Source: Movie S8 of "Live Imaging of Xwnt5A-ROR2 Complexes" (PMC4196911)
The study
The authors fused the Xenopus non-canonical Wnt ligand Xwnt5A to EGFP. They test whether the fusion is active and examine its location, its mobility and its relation to the co-receptor ROR2, in cultured cells and in tissue explants from Xenopus embryos.

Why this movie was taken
It is a longer recording of the tagged ligand without tagged ROR2, in a dorsal marginal zone (DMZ) explant at stage 10.5, the onset of gastrulation. Green is Xwnt5A-EGFP. Red is most likely Gap43-mCherry, a membrane-anchored lineage tracer; the movie caption does not name it, but the matching figure does. In that figure, mRNAs (150 pg ligand, 125 pg tracer) were injected into the two dorsal blastomeres of eight-cell embryos and DMZs explanted at stage 10.25. Single panel, spinning disc microscopy; optical sections 0.5 µm apart, every 20 s for about 10 min at room temperature. The printed clock runs from 0 to 9 min 50 s. Scale bar length not stated.

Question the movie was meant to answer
Where is Xwnt5A-EGFP in DMZ explant cells, how is it distributed, and does this change over time?

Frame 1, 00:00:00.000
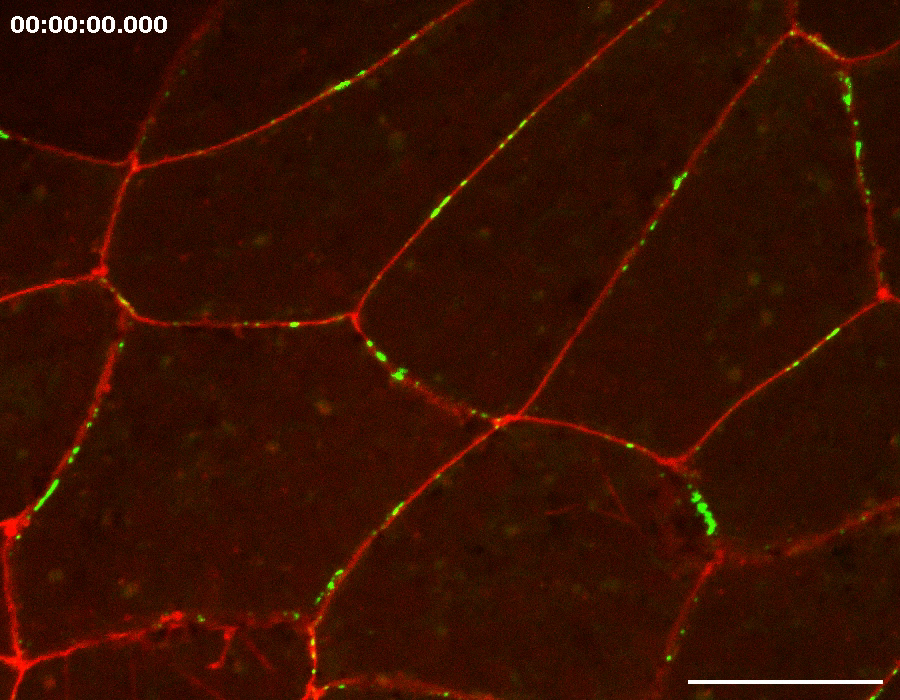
The dorsal marginal zone is the gastrula tissue whose mesoderm will involute and narrow and lengthen by convergent extension. From other work, Wnt5A is a lipid-modified secreted ligand that clings to membranes and heparan sulfate proteoglycans, and it signals through Frizzled receptors and ROR2 to regulate cell polarity and movement without β-catenin. Here the cells make Xwnt5A-EGFP from injected mRNA without tagged ROR2, so only endogenous binding partners can hold it. The movie asks where the ligand settles and whether it moves.

At the start, the cells form a tightly packed sheet, their contacts traced almost continuously by the membrane marker, probably Gap43-mCherry. Xwnt5A-EGFP instead gathers in discrete puncta and short elongated patches along those contacts. Some contacts carry dense clusters while others are nearly bare, so the ligand does not simply follow the amount of membrane. Local capture by receptors or proteoglycans could explain this, as could uneven delivery by secretion. Neighbouring membranes are too close to tell which cell made or holds each cluster. Cell interiors show only faint spots, often in both channels, possibly yolk autofluorescence rather than ligand vesicles. Thin membrane-marked processes extend from some borders, probably protrusions reaching across neighbouring cells.

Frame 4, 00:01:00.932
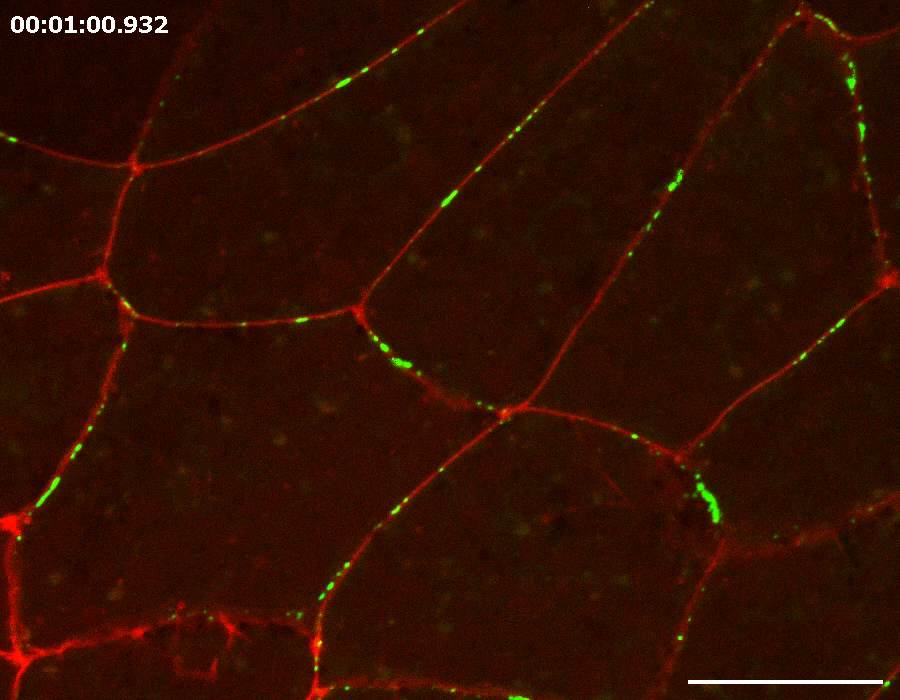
Xwnt5A-EGFP stays where it had gathered. Over this minute most of the larger clusters can be followed on the same contacts, riding along as the cells shift and the borders toward one side of the explant are displaced more than those opposite. Sparsely decorated contacts remain sparse. Freely diffusing ligand would spread out within seconds, so it is probably held by membranes, receptors or proteoglycans, although persistent clusters could still exchange molecules.

The clusters are not rigid. On the short contact with the heaviest load, separate puncta draw into a nearly continuous band, and the clump on the short contact near the middle of the sheet lengthens along the border. Neighbouring clusters may be merging within the membrane, but a contact tilting through the optical section could also align them.

The thin membrane processes remodel faster, changing shape and branching between time points. They carry little visible ligand, so these frames give no sign that they deliver it.

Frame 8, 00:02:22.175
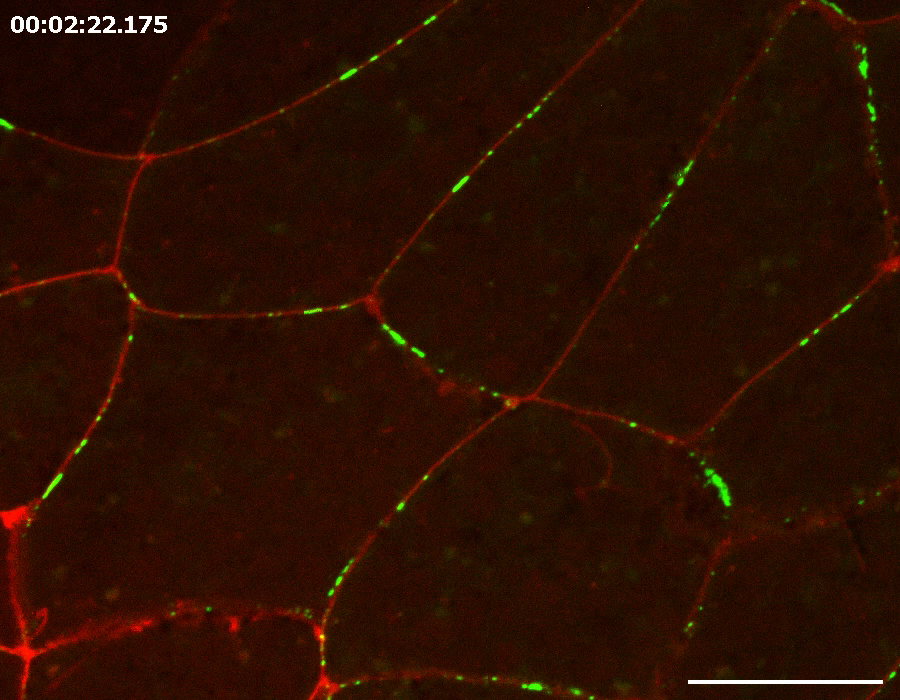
Most Xwnt5A-EGFP remains held in place between the cells, but one punctum travels. On one long oblique contact, the puncta keep their order and roughly their spacing while the whole contact shifts with the tissue, which fits anchoring to membrane or matrix partners. On the contact descending from the central junction, where four contacts nearly meet, a small punctum instead moves away from that junction by about a tenth of the contact's length in 80 seconds and closes on the next cluster. Contact length barely changes, so tissue drift cannot explain it; lateral diffusion or membrane flow probably does.

Within some patches, Xwnt5A-EGFP also redistributes. On the short contact near the middle of the sheet, puncta close to one junction consolidate into one elongated patch while the neighbouring larger clump shrinks. On the second long oblique contact, a compact clump loosens into a finer string. Clusters could be merging, splitting or exchanging ligand, but changing focus could mimic this.

The thin process beneath the border beside the central junction bends, then bows into an arc over about 80 seconds, while loops at the lower border largely disappear. A faint spot on the bowed process could be ligand or autofluorescence. No cells exchange neighbours.

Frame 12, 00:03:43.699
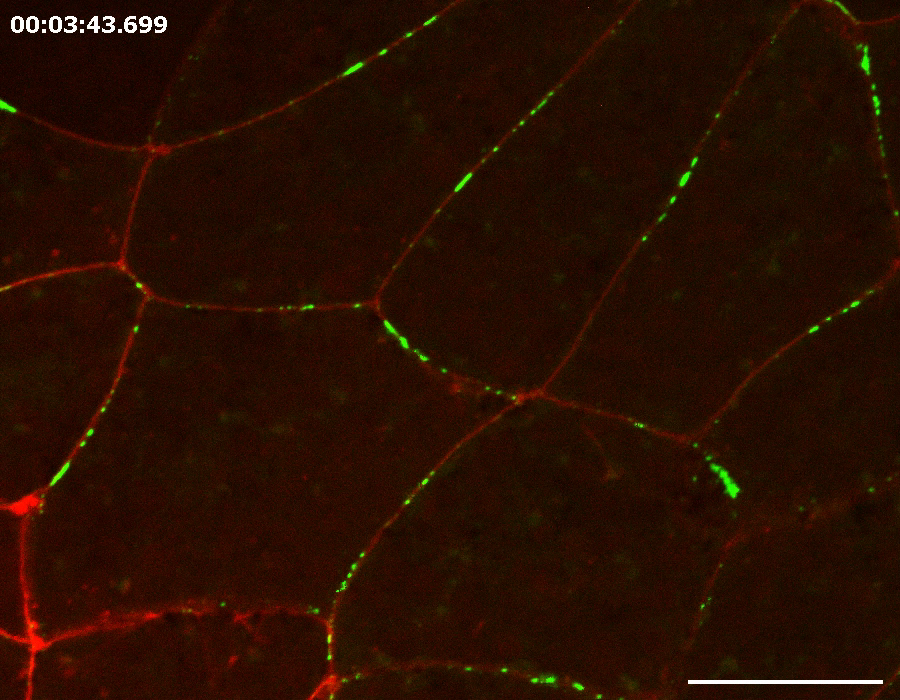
Xwnt5A-EGFP is still held at the cell contacts, and its fine-scale rearrangement now looks partly reversible. On the second long oblique contact, the string described earlier gathers back into a compact clump with separate puncta below it. On the nearly horizontal contact, an elongated patch separates into puncta, fuses and separates again. This back-and-forth suggests small clusters jostling within a confined stretch of membrane, though slight focus changes could contribute. Net movement also occurs: on the contact below the central junction, the travelling punctum reaches the next cluster and by 3:23 cannot be told apart from it, and on the middle contact the elongated patch stretches toward its junction with the nearly horizontal contact. On the curved contact, by contrast, the large patch and its neighbouring puncta keep their order as the tissue drifts.

The membrane-rich corner beside that patch stays almost free of ligand, again separating ligand capture from membrane abundance.

The membrane processes turn over faster: the small loop near the lower junction collapses within about 40 seconds, while the bowed process shortens and straightens. Retraction is likely, but they could also have left the optical plane. The major ligand clusters persist regardless.

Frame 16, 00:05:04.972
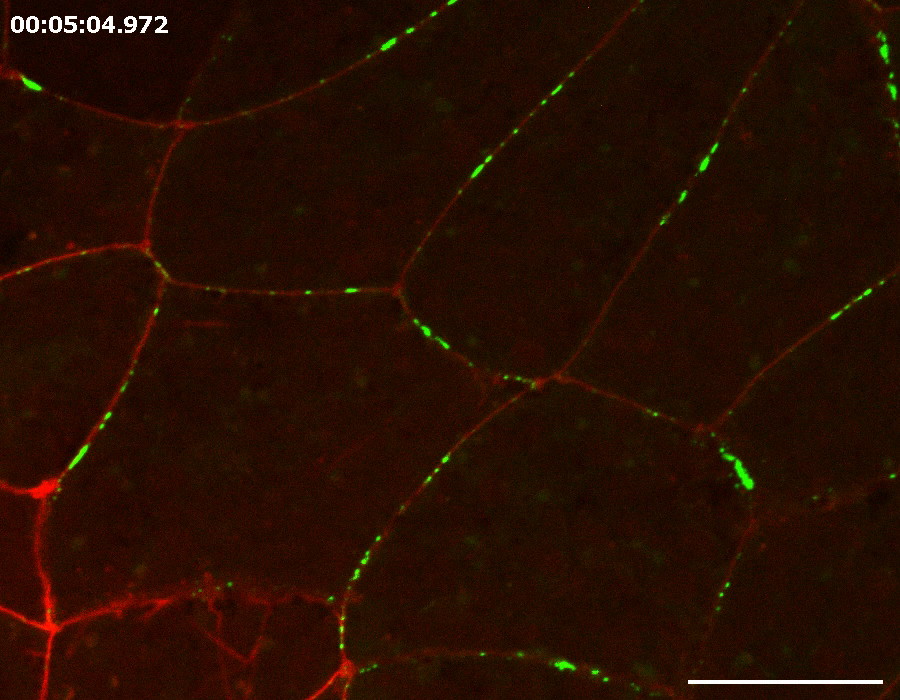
Xwnt5A-EGFP disappears from one stretch of contact while most clusters stay. On the middle contact, the part of the patch nearest the junction with the nearly horizontal contact breaks into puncta and is almost gone by 5:05. Ligand there falls by about three-quarters within a minute, while the rest of that patch and the next one stay bright, which argues against bleaching or whole-contact defocus. The ligand may have dispersed or been internalized, although no departing vesicle is seen. In other Xenopus work, membrane puncta of Wnt8 entered cells within seconds (PMC5719454).

On the nearly horizontal contact, the brightest patch shifts toward that same junction, mostly in the last 40 seconds, while the punctum behind it stays put and contact length barely changes. This is lateral mobility or exchange, not tissue drift. On the first long oblique contact, the elongated patch splits in two. The large patch on the curved contact keeps its place and order, so mobility differs between sites.

Below the lower border, a cell's membrane process branches into an angular network within about 40 seconds, and faint straight processes emerge across the cell above. The bowed process beneath the border beside the central junction vanishes. These probably extend, retract or change focus, and carry almost no ligand.

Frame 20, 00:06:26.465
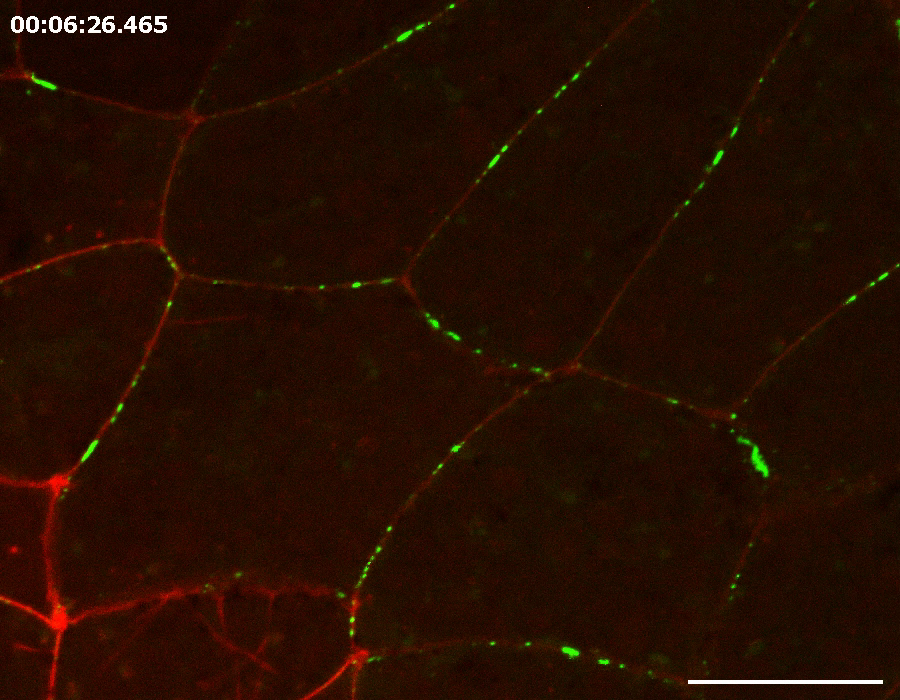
Xwnt5A-EGFP stays at the contacts, and its local mobility now looks irregular rather than directed. On the nearly horizontal contact, the patch that had advanced slips back slightly, then holds a roughly constant distance from its junction with the middle contact, and weaker ligand signal appears between the two. Diffusion within a confined stretch of membrane, or exchange between clusters, therefore explains that movement better than sustained transport. The ligand lost from the middle contact does not return.

Elsewhere, clusters move relative to each other. On the second long oblique contact, the main clump and the punctum beyond it, already separate, drift apart while those below become a finer string; the split patch on the first oblique contact stays in two. The dense band on the short loaded contact persists. So does the large patch on the curved contact, but it has shortened to about 70% of its starting length, so holding is strong rather than absolute.

The network below the lower border changes from an angular loop to straighter branches. Near the curved contact's upper end, a faint streak fades, then reappears longer and reaches the border, suggesting extension or a return to focus. Neither carries obvious ligand. The membrane marker has faded to about a third on central contacts, probably by bleaching, so membrane strength can no longer be compared fairly across the sheet.

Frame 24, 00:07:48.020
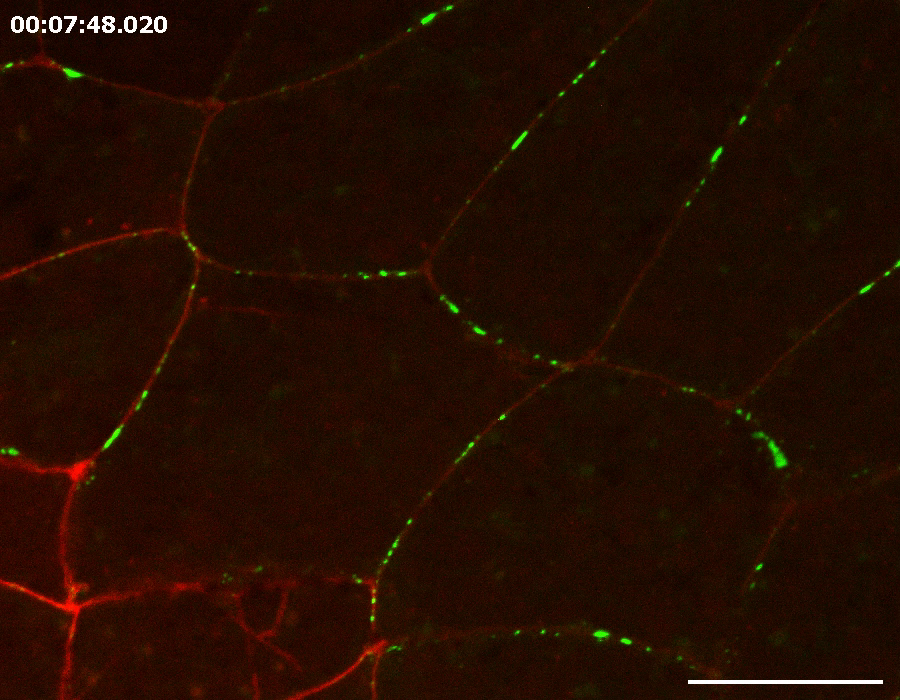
Xwnt5A-EGFP remains held between the cells, and clusters keep breaking up and regrouping with no shared direction. On the contact below the central junction, a bright punctum separates from its cluster within 20 seconds and by 7:28 lies about an eighth of the contact's length nearer that junction, where it stops. Such a fast step followed by a halt suggests lateral movement ending in recapture, although a regrouping of unresolved puncta could look similar. On the first long oblique contact, the split patch is again one elongated patch. On its neighbour, the main clump shifts toward the central junction, widening its gap from the punctum beyond. The brightest stretch of the nearly horizontal contact becomes a row of puncta near its junction with the middle contact. Opposite outcomes on adjacent borders favour confined local mobility over tissue-wide flow.

The cells also remodel their contacts: the border between the central junction and the heavily loaded short contact shortens by about 6%, while the loaded contact lengthens slightly and its band thins and dims, with puncta at one end. Unequal cell movement or tilting could cause this. No neighbours exchange.

The membrane branches below the lower border re-form a loop. Ligand puncta sit near its base, not along it. A few weak puncta also flank the membrane-rich corner, so it is not wholly ligand-free.

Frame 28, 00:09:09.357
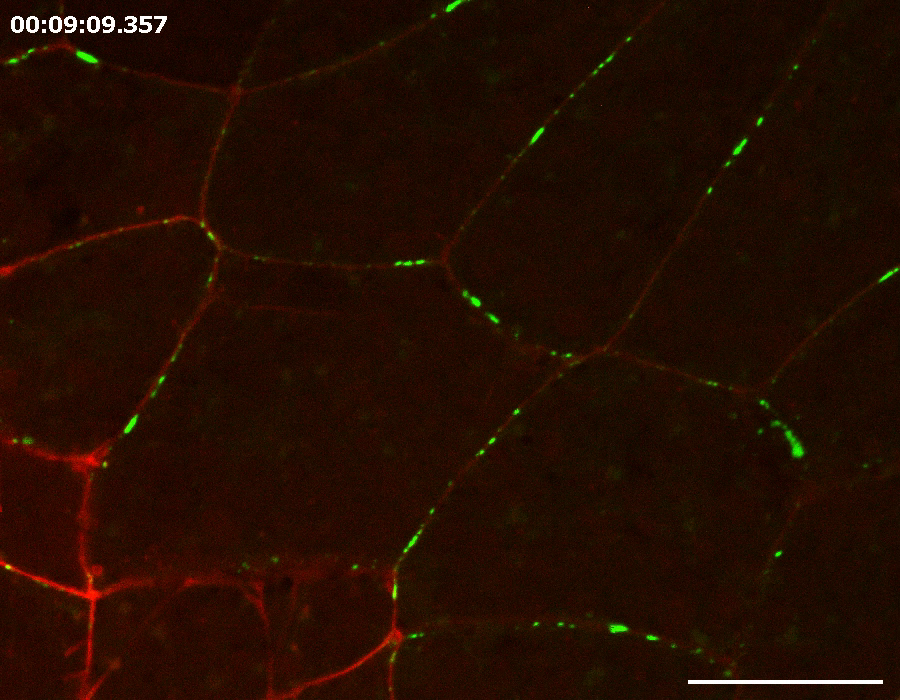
Xwnt5A-EGFP is still held at the cell contacts after nine minutes, and several recent displacements reverse, strengthening the case for largely confined, undirected movement. On the second long oblique contact, the clump and the punctum that had separated approach each other again. The row on the nearly horizontal contact compacts beside its junction, mostly in the last 20 seconds. On the contact below the central junction, opposite changes occur side by side: one elongated cluster resolves into two puncta, while puncta nearer the lower end draw together into a patch. The punctum that split off earlier keeps its new position. Diffusion within limited membrane stretches, with reversible clustering, probably explains this, though focus may contribute.

At the membrane-rich corner, weak puncta gather into one brighter spot against the membrane, so ligand can accumulate there too. The large patch nearby keeps its place but goes on shortening, to little more than half its starting length. Ligand there may be compacting or leaving slowly.

The border leading to the heavily loaded contact stops shortening and lengthens slightly, so its earlier shortening was not sustained contraction; neighbours remain unchanged.

The loop below the lower border opens into separate branches. The streak from the curved contact lengthens overall, with some fluctuation, favouring real extension, yet carries no obvious ligand.

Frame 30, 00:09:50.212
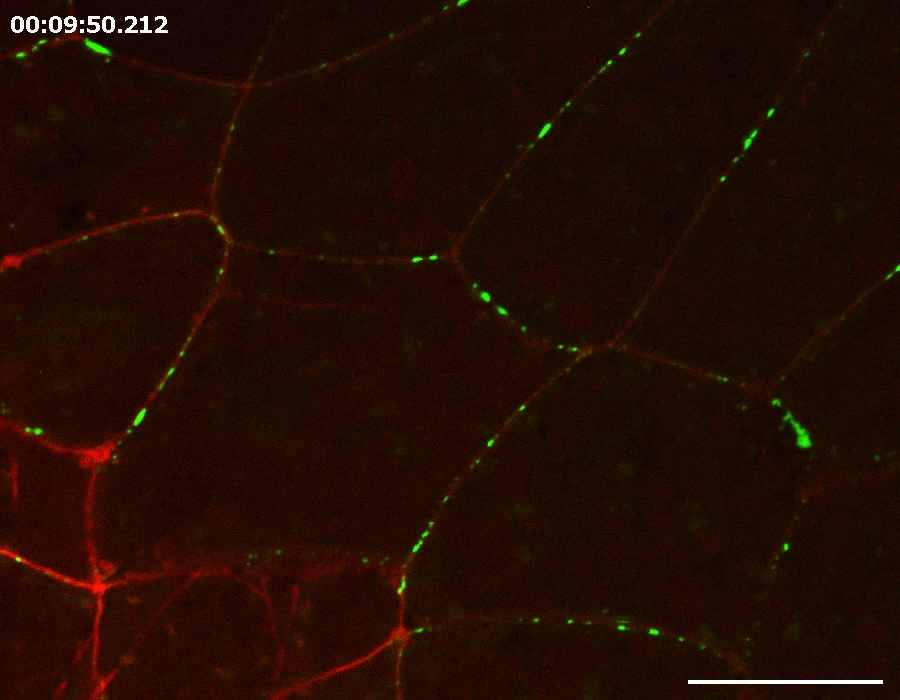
Xwnt5A-EGFP ends the recording where it began, in clusters at cell contacts. On the lower border, the brightest cluster becomes diffuse and then shrinks to a small punctum within 40 seconds, losing more than half its signal, while its neighbour stays bright. This is probably not yet a lasting loss: the same cluster had turned ragged and dim at 7:07 and 8:08 and recovered within 20 to 40 seconds. The present dip is deeper, but the movie stops before it could recover. A loosely held cluster moving in and out of the optical plane would explain this as well as dispersal or internalization, and no vesicle is seen leaving.

Elsewhere, clusters on the second long oblique contact keep their order, while the row on the nearly horizontal contact draws together from three puncta into two. The band on the heavily loaded contact thickens again and shifts toward the border leading to the central junction, although the contact's length hardly changes.

The membrane-rich corner becomes lobed, probably by local protrusion or folding, as its ligand spot separates into weaker puncta; accumulation there was brief. The faint streak reaches farther, still without obvious ligand.

Overall, ten minutes show ligand mostly confined between cells, with local movement, some of it reversible, and no visible long-range spread.

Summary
Cells of the dorsal marginal zone hold Xwnt5A-EGFP in discrete clusters where they touch, while the membrane marker (probably Gap43-mCherry) runs almost continuously along most borders. From other work, Wnt5A binds membranes, proteoglycans and Frizzled/ROR2 receptors; such binding probably retains it here, though the movie identifies no partner.

The contact pattern is present at 0:00 and persists to 9:50, as the sheet drifts without neighbour exchange. The large patch on the curved contact and the dense band on the short contact remain visible throughout, but the patch shortens to about half its length and the band thins before partly recovering. Single puncta travel: on the contact below the central junction, one moves about an eighth of the contact's length between 1:00 and 3:00 and joins a cluster, and another splits off at 6:47 and moves the opposite way. On the nearly horizontal contact, ligand shifts toward its junction with the middle contact by 5:05 and forms two puncta by 9:50. Elsewhere patches split and regroup, although focus may contribute. Between 4:04 and 5:05, part of the middle contact loses most of its ligand and does not regain it. The brightest cluster on the lower border dims at the end, but had dimmed and recovered before.

Thin membrane processes remodel within tens of seconds, with little obvious ligand.

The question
The movie answers this partly. Location and distribution are clear at this resolution: Xwnt5A-EGFP lies mainly at cell contacts, as puncta and elongated patches of unequal density, in every frame from 0:00 to 9:50. The overall pattern is stable over ten minutes, but clusters shift, divide, regroup and are occasionally lost locally. No long-range spread is visible.

It cannot show which neighbour made or holds a cluster, whether ligand is on the surface or just beneath it, or whether lost ligand was internalized. Dim, diffuse or intracellular ligand could be missed, and single-plane views leave some splitting and dimming uncertain. The membrane marker fades by about three-quarters on central contacts, probably by bleaching, so late ligand-to-membrane comparisons are unsafe.

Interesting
1. Ligand load differs between contacts and does not follow membrane signal, already at 0:00, before the marker fades: the border below the membrane-rich corner is nearly bare although as strongly marked as central contacts that carry many clusters, whereas the heavily loaded short contact has little marker. Uneven mRNA inheritance, secretion or capture could explain this; a tilted contact could contribute to the weak marker. Mosaic ligand expression beside unlabelled cells, with ROR2, Frizzled or proteoglycan depletion, would separate these.

2. Clusters differ in mobility: the curved-contact patch keeps its place while puncta on the contact below the central junction travel in either direction, each moving and then joining a cluster or stopping. Cluster size or binding strength may set mobility. I am moderately confident; fast volumetric tracking and FRAP of individual clusters would test it.

3. The local loss on the middle contact is the clearest candidate for ligand turnover, since neighbouring patches on that contact stay bright. Uptake is plausible: other work links Wnt5a/Ror2 signalling in Xenopus to caveolin-dependent endocytosis (PMC6821757). Here it is a guess, because no vesicle is seen. Faster volumetric imaging with an endosome marker and endocytosis inhibitors would distinguish uptake from dispersal or focus change.

